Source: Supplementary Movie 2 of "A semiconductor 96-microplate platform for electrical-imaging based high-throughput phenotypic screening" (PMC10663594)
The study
The authors built a 96-well plate with a 64 × 64 electrode array (25 µm pitch, 1.6 × 1.6 mm) under each well, and use label-free impedance images to follow live cells and their responses to compounds.

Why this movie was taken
It shows a full plate of MDCK cells (canine kidney epithelium) given a set of compounds. These are impedance maps, not optical images. Red is VF 250 Hz (barrier), green is VF 16 kHz (cell flatness), blue is the inverse of LF 16 kHz (detachment from the surface). Rows A-H, columns 1-12; three wells per condition, outlined in black: media, DMSO, cyclophosphamide, cytochalasin D, alisertib, gefitinib, vinblastine, anisomycin, paclitaxel, decitabine, bosutinib and dexamethasone, with doses printed. Cells were seeded at 0 h and compounds added at 27 h; the printed clock runs from 0 to 72.08 h. Scale bar 500 µm.

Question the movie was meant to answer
How do barrier, flatness and attachment of the cell layer change over time, before and after each compound and dose, compared with the controls?

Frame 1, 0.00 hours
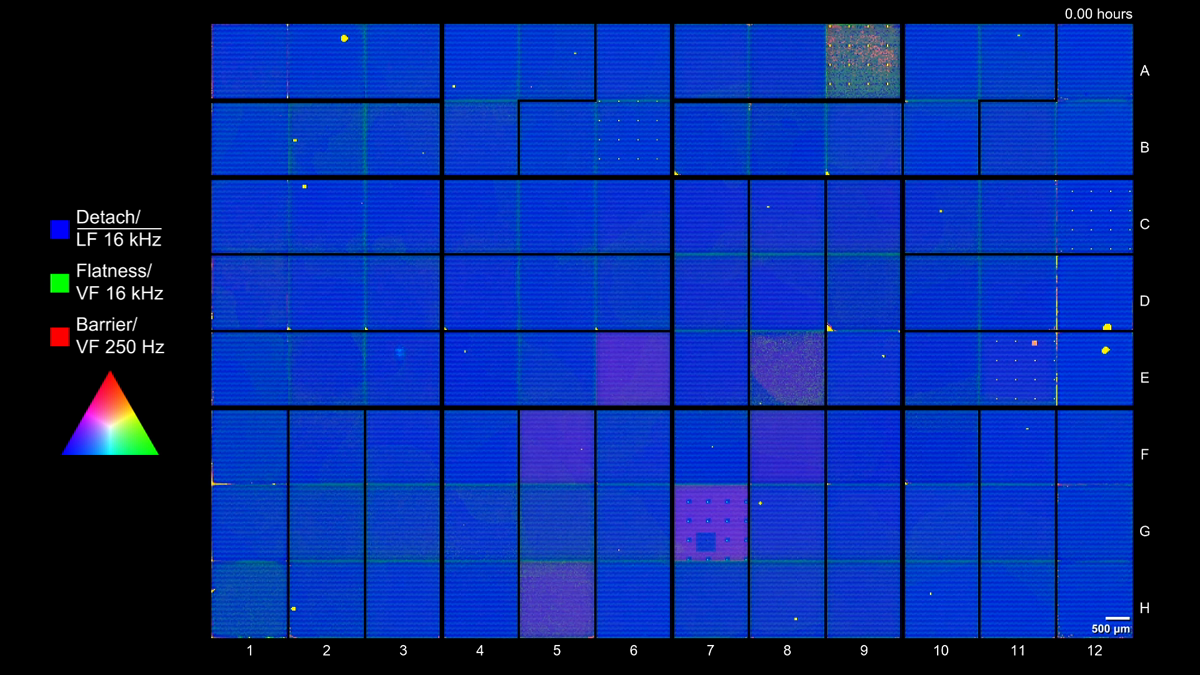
MDCK cells are kidney tubule epithelium that, given a surface, normally build a sealed sheet. Rounded cells settle, grip the substrate through integrins and flatten by actin-driven spreading. Neighbours then join through E-cadherin, and tight junctions close the gaps between them, restricting ion flow. The electrodes follow these steps without labels: the LF 16 kHz signal reports attachment, shown inverted as detachment, while VF 16 kHz reports flatness and VF 250 Hz reports barrier.

The compounds due at 27 h strike different supports of that sheet: actin (cytochalasin D), microtubules (vinblastine, paclitaxel), mitosis through Aurora A (alisertib), EGFR and Src/Abl signalling (gefitinib, bosutinib), translation (anisomycin), DNA integrity or methylation (cyclophosphamide, decitabine) and glucocorticoid signalling (dexamethasone). Media and DMSO wells give the baseline.

At 0.00 h no epithelium exists yet. The detachment signal dominates nearly every well, with little flatness or barrier, as expected if just-seeded cells are still suspended or barely touching the electrodes. Wells look alike across the future treatment groups, so later differences can be judged against a common start. A9, E8, G7 and a few others deviate, but their uniform offsets, speckle or regular dot grids probably reflect electrode or wetting effects rather than early barrier formation.

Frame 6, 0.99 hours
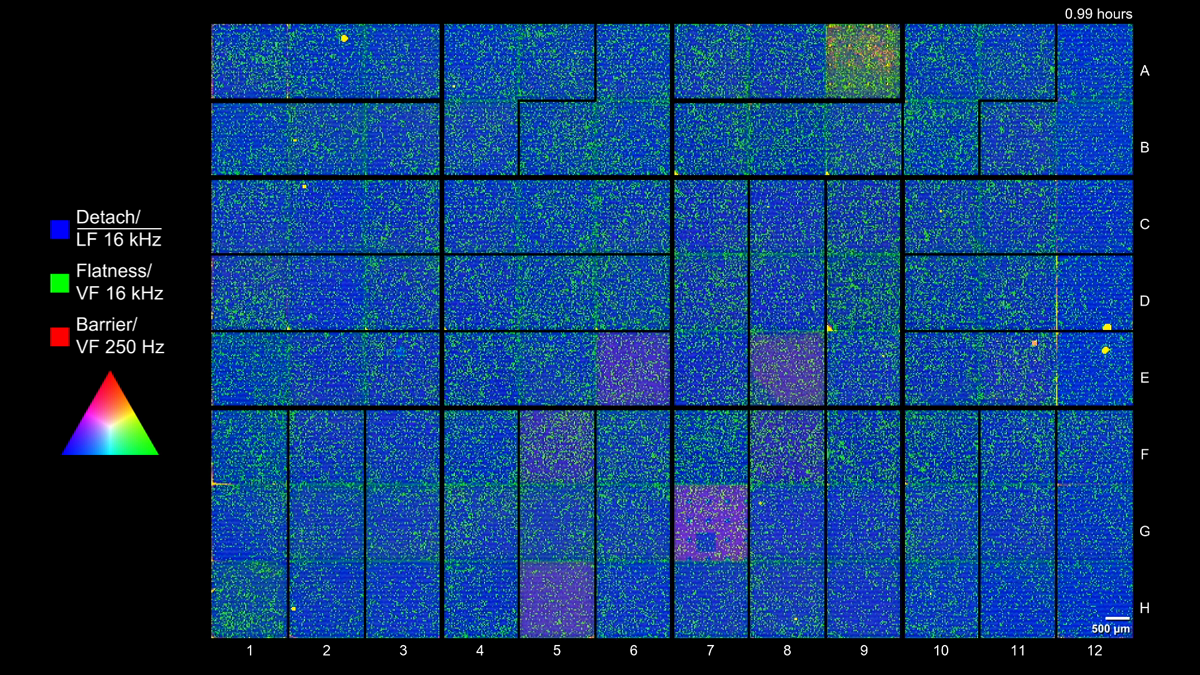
MDCK cells are landing and taking hold of the electrodes, the first step toward a sheet. Little changes until about 0.25 h; sparse flatness spots appear by 0.5 h and multiply steeply to 0.99 h, with detachment giving way at the same points. That lag fits rounded cells sinking through medium, then gripping through integrins and starting actin-driven spreading. With a 25 µm electrode pitch, each spot is probably one cell or a small cluster.

Bare electrodes still separate many spots, and barrier has not risen with flatness. Isolated cells leave open paths for ions, so a barrier must wait for continuous cell-cell contact and tight junctions. All future treatment groups show the same onset, though coverage is patchy and thinner in parts of column 12, probably from uneven seeding or settling.

The regular dot grids in B6, C12 and E11 have faded, supporting a wetting or electrode origin, while the offsets in E6, G7 and H5 persist beneath the arriving cells.

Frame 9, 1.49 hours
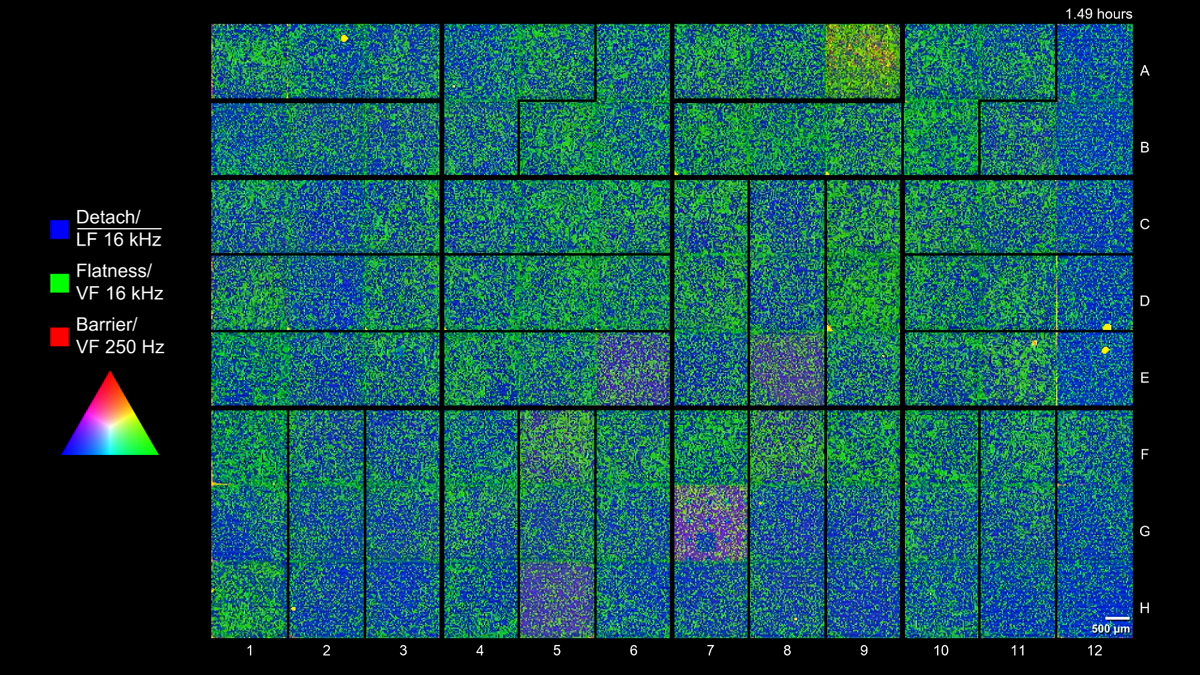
The MDCK cells are now spreading on the substrate and meeting neighbours, so isolated footholds become a patchy network. Flatness rises steadily from 0.99 through 1.24 to 1.49 h as its spots multiply, thicken and link into short chains and clumps, while detachment shrinks to the gaps between them. Actin-driven lamellipodia and new integrin adhesions probably widen each footprint across more of the electrodes, though late-settling cells could also add to the coverage.

Barrier still does not rise with flatness. Touching footprints may be starting E-cadherin contacts, but the remaining gaps would let ions bypass any junctions. A9's mixed barrier-flatness signal strengthens, but over its early offset it is weak evidence of a seal.

D9 and H1 are ahead, while column 12, D2 and parts of rows G and H lag. No compound is present yet, so this spread reflects seeding or settling and must be discounted when treatments are compared.

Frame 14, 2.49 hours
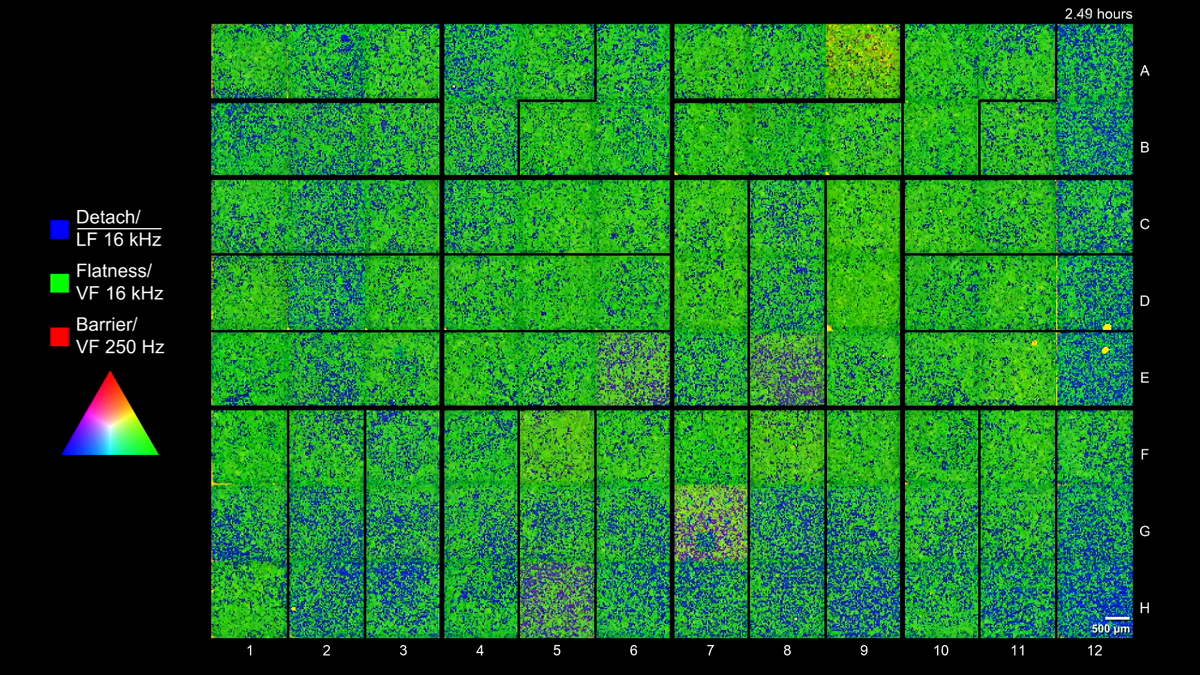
The MDCK cells have turned the patchy network into a nearly continuous but still perforated layer. Flatness expands steadily and becomes the dominant signal in most wells, while detachment shrinks from a connected background to scattered gaps. Because gaps close throughout each well rather than from one edge, local spreading of cells already in place is probably the main driver, with actin pushing lamellipodia onto bare electrodes and new integrin adhesions holding them.

In the fullest wells, such as C9, D9 and E11, a faint barrier component now joins flatness by 2.49 h. Early E-cadherin contacts and narrowing paths between cells could raise VF 250 Hz this way; with holes remaining, it is not evidence of sealed tight junctions.

Column 12, D2 and much of rows G and H are catching up but still lag, supporting thinner or later seeding. In A2, a bright spot shrinks and leaves a bare patch, probably where a bubble had kept cells off.

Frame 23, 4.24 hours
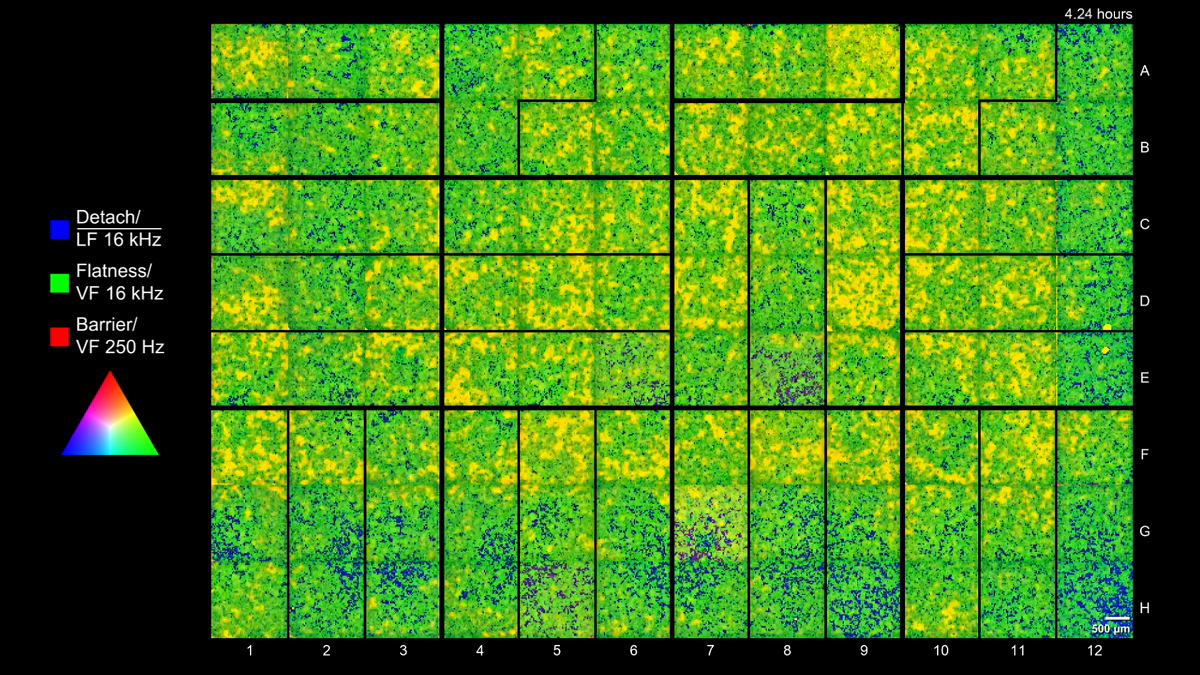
The MDCK cells are moving from covering the surface to closing the paths between neighbours. Barrier stays faint until about 3 h, forms distinct patches by 3.5 h, then strengthens and merges through 4.24 h, most extensively in D9, F5 and F8. These patches span several electrodes, so they probably represent multicellular islands, and they enlarge around their starting sites, as in D1.

Barrier lags flatness by an hour or more, which fits a sequence in which E-cadherin contacts recruit ZO-1, occludin and claudins into tight junctions. Tighter cell-substrate clefts or crowding could also raise VF 250 Hz, so this is partial resistance, not proof of a mature seal.

Remaining detachment gaps shrink, but they persist in C8-E8, column 12 and rows G and H, where barrier is generally weaker. That match suggests local density sets the timing, because a nearby hole lets current bypass any junctions. With no compound yet added, these are baseline differences.

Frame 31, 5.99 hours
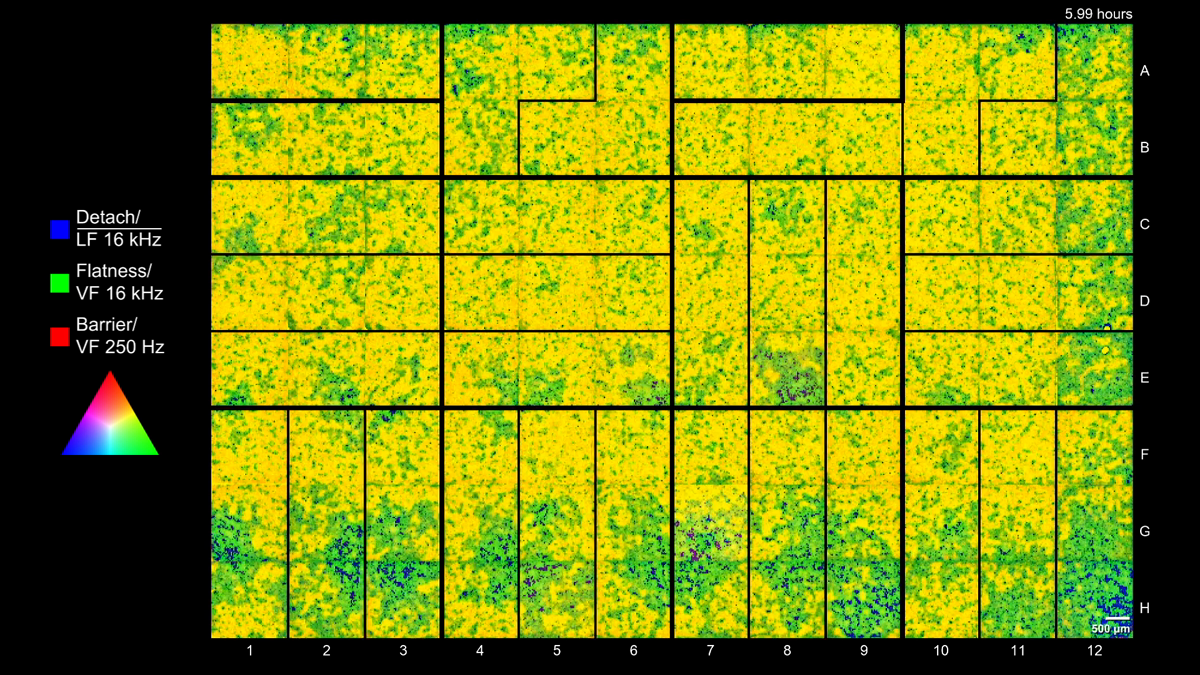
The MDCK cells now join their separate barrier islands into a connected epithelium across most of the plate. Barrier spreads fastest between about 4.5 and 5.2 h, outward from existing patches, then slows as the fullest wells leave only small flatness-only spots. Since these cells were already flat, the main change is probably at their borders: E-cadherin contacts mature, actin belts pull neighbours together and claudin strands narrow the paths for ions. In calcium-switch experiments, MDCK junctions likewise assemble within hours. Tighter clefts beneath the cells could contribute.

C8 and D8, perforated at 4.24 h, largely catch up as their holes close, supporting the idea that gaps delay barrier. Around the G-H boundary, in H9 and in H12, holes persist inside wider zones of flatness without barrier. Current leaking through the holes could depress the barrier signal nearby, or sparse cells there may simply have younger junctions. This unevenness is still pre-treatment baseline.

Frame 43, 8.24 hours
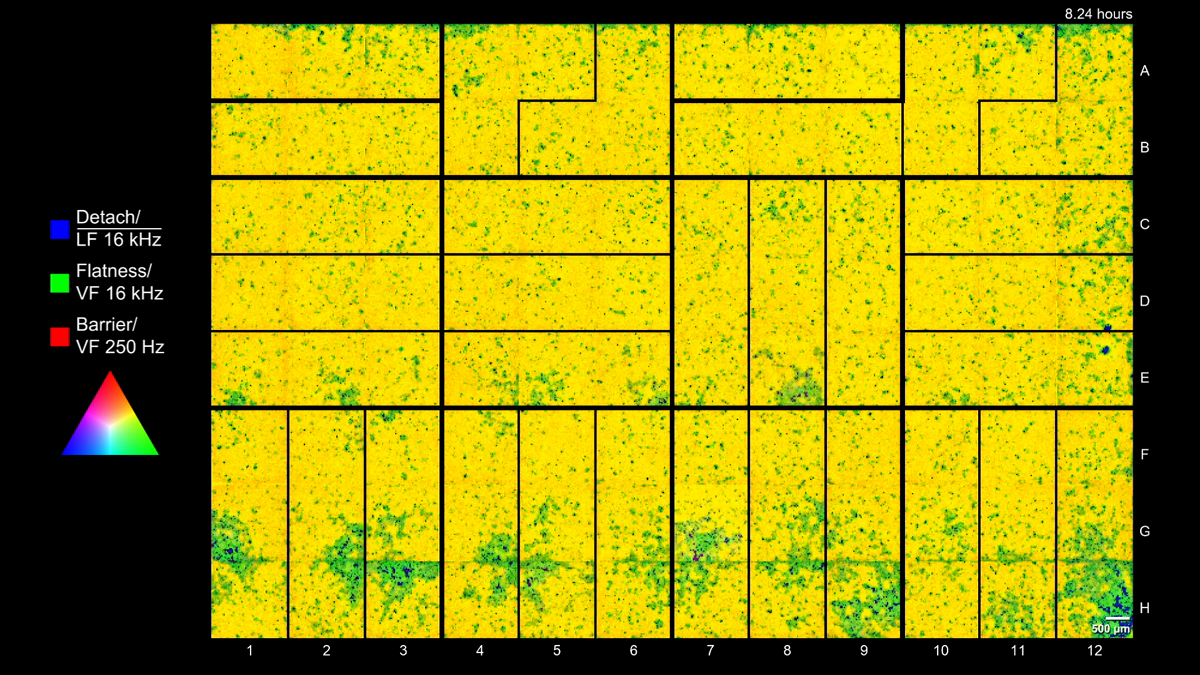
The MDCK cells now seal most of the remaining weak points, leaving a nearly continuous epithelium broken mainly by pinholes. Barrier fills the flatness-only spots fastest before about 7 h, then more slowly; much of C12-F12 catches up too. Neighbours probably extend lamellipodia into the last gaps, zip up E-cadherin contacts and complete their tight-junction belts. Once a gap closes, the region around it can resist current as a unit, which would explain why barrier spreads so quickly.

The large defects at the G-H boundary, in H9 and in H12 shrink from their edges, but keep detached cores ringed by flatness without barrier. Small spots in otherwise sealed wells often have a similar core and rim, which favours leakage through holes, though younger junctions at the rims remain possible. Some of these spots could instead be cells rounding for mitosis or dying.

At the D12-E12 border, two compact objects that had blocked current since 0 h shrink away and leave detached footprints of the same outline. They were probably trapped bubbles, like A2's earlier, so these are patches that cells never reached rather than cells lost from the sheet.

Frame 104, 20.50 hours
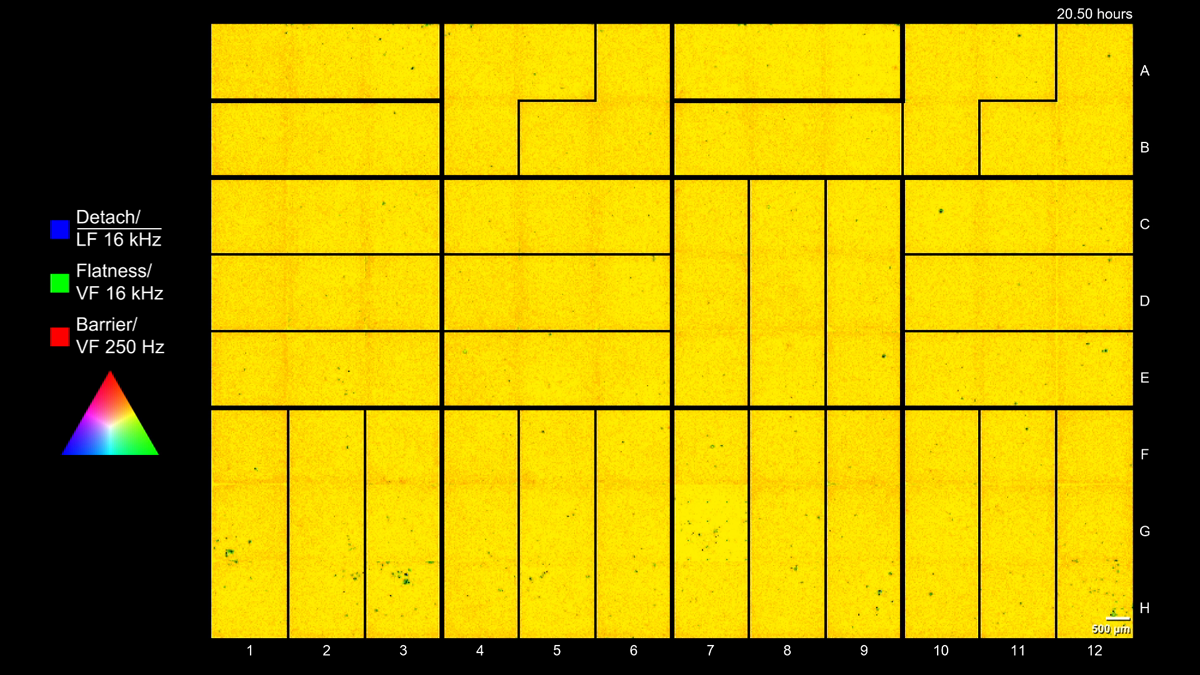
The MDCK cells complete their sheet, giving nearly every well the same sealed starting state 6.5 h before compounds. Gaps close quickly until about 14 h, then the last pinholes disappear slowly. The large defects at the G-H boundary, in H9 and in H12 shrink from their margins, and barrier follows as their detached cores close. That order supports leakage through holes, and the steady loss of small spots argues against mitosis or death as their main cause. Crawling neighbours probably drive the closure, with divisions over these 12 h adding cells and junctions maturing behind them.

The D12-E12 footprints shrink to specks, so cells can recolonize that surface. Small defects remain in G1, H3, H9 and H12, while G7's many spots are harder to assign because that well has been offset from the start. Spots in E9 (by about 14 h) and C10 (by about 16 h) appear exactly where small high-impedance objects sat at 0 h. A bubble or particle that clears late and exposes uncovered electrodes is therefore likelier than cell death.

Barrier sits at the top of the display range nearly everywhere, so its uniformity does not prove that resistance has plateaued.

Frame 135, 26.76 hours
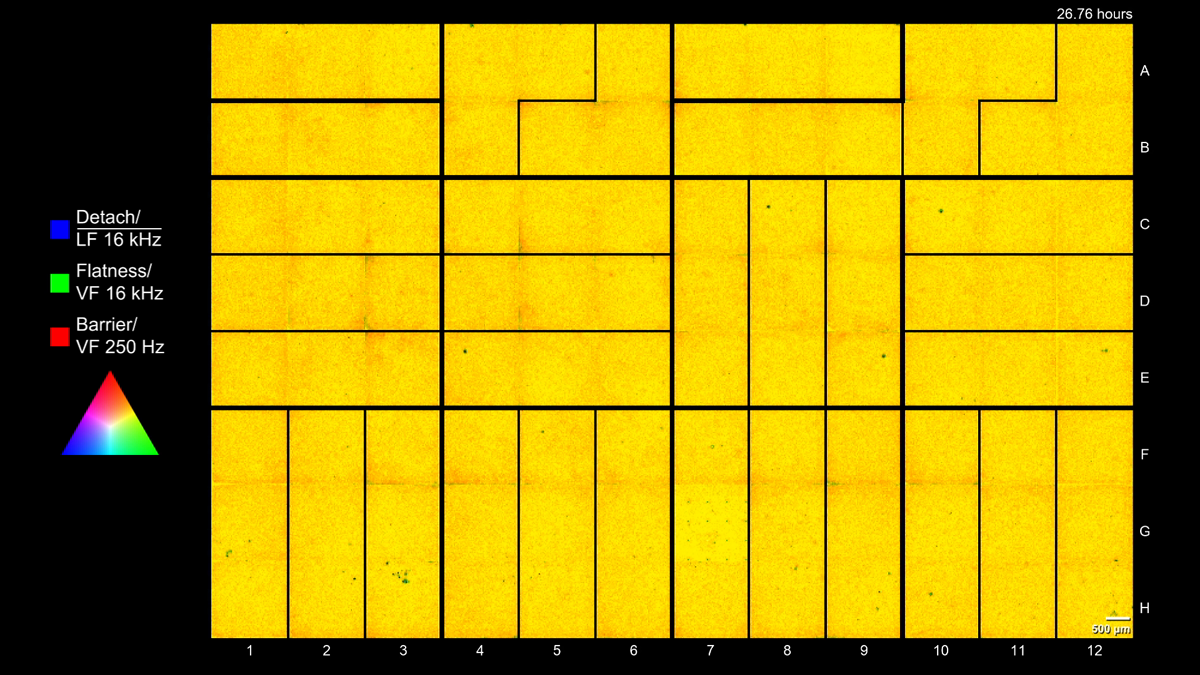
The MDCK cells now maintain a closed sheet and keep repairing its last flaws, giving the final baseline before compounds arrive at 27 h. Pinholes clear across rows E-H, and the G1 and H12 clusters shrink; H3 closes slowest and still has an open core. G7's irregular holes fade to a regular dot grid, so its remaining spots are probably electrode-related.

Flatness slips by about 4% over the plate, most clearly at array edges and around D2-D3, C4-D5 and the F-G boundary. Barrier is already at the display ceiling, so the shifted balance is falling flatness and cannot show a barrier gain. Continued division in a confined sheet probably packs cells into narrower, taller shapes; crowded epithelia elsewhere grow in height [PMC7312920]. The bias toward array edges may be partly a measurement effect.

The E9 and C10 spots persist, while new ones appear in C8 (by 21.5 h) and E4 (by about 24.5 h). Both again lie where a small high-impedance object sat at 0 h, so a late-clearing bubble or particle is the best explanation, and none can be a drug effect.

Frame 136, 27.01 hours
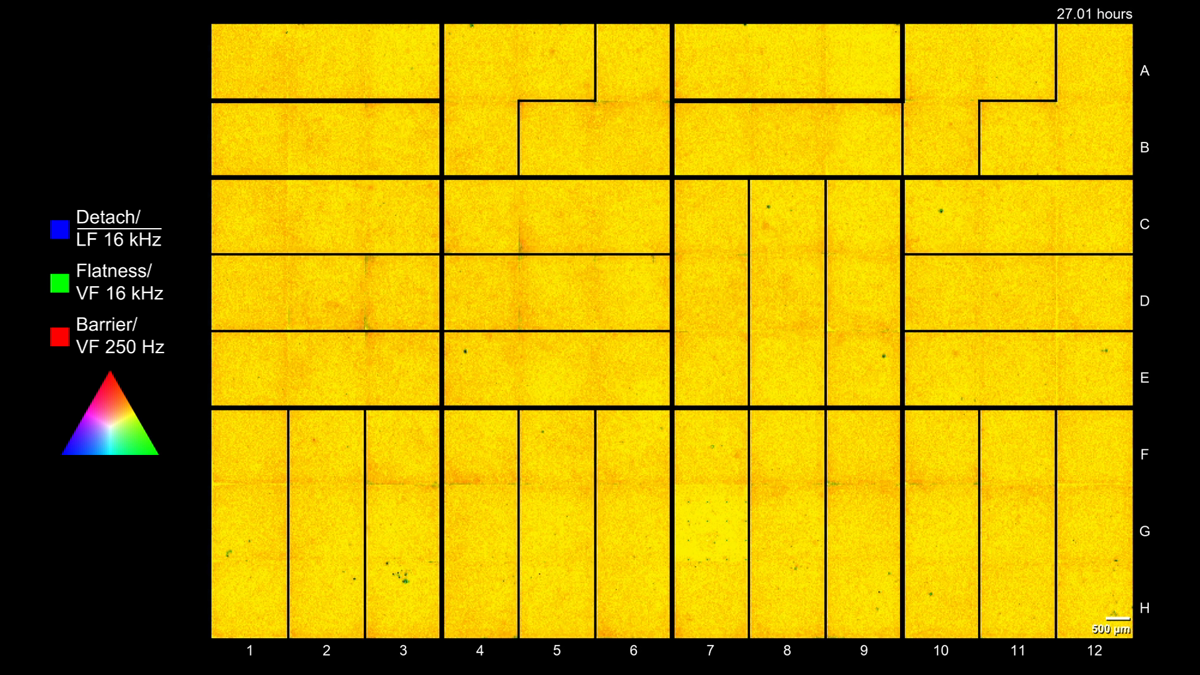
The MDCK sheet holds steady as the clock reaches the nominal time of compound addition. Barrier and flatness stay balanced in every treatment group, with no new detachment, and the open core in H3 and the spots in C8, C10, E4 and E9 persist essentially unchanged. Slight shifts in barrier-to-flatness balance, as in D2 and F2, are too small to call events.

No group yet departs from the controls. The frames cannot show whether compounds are already in the wells, but even fast agents such as cytochalasin D need time to diffuse in and disassemble actin. This frame therefore works as the last reference state, and large differences that follow can be weighed against nearly matched, sealed layers. Flatness differs by only a few percent between wells, lowest in D1-D4; barrier is close to the top of the display range, so the match in barrier is less certain than it looks.

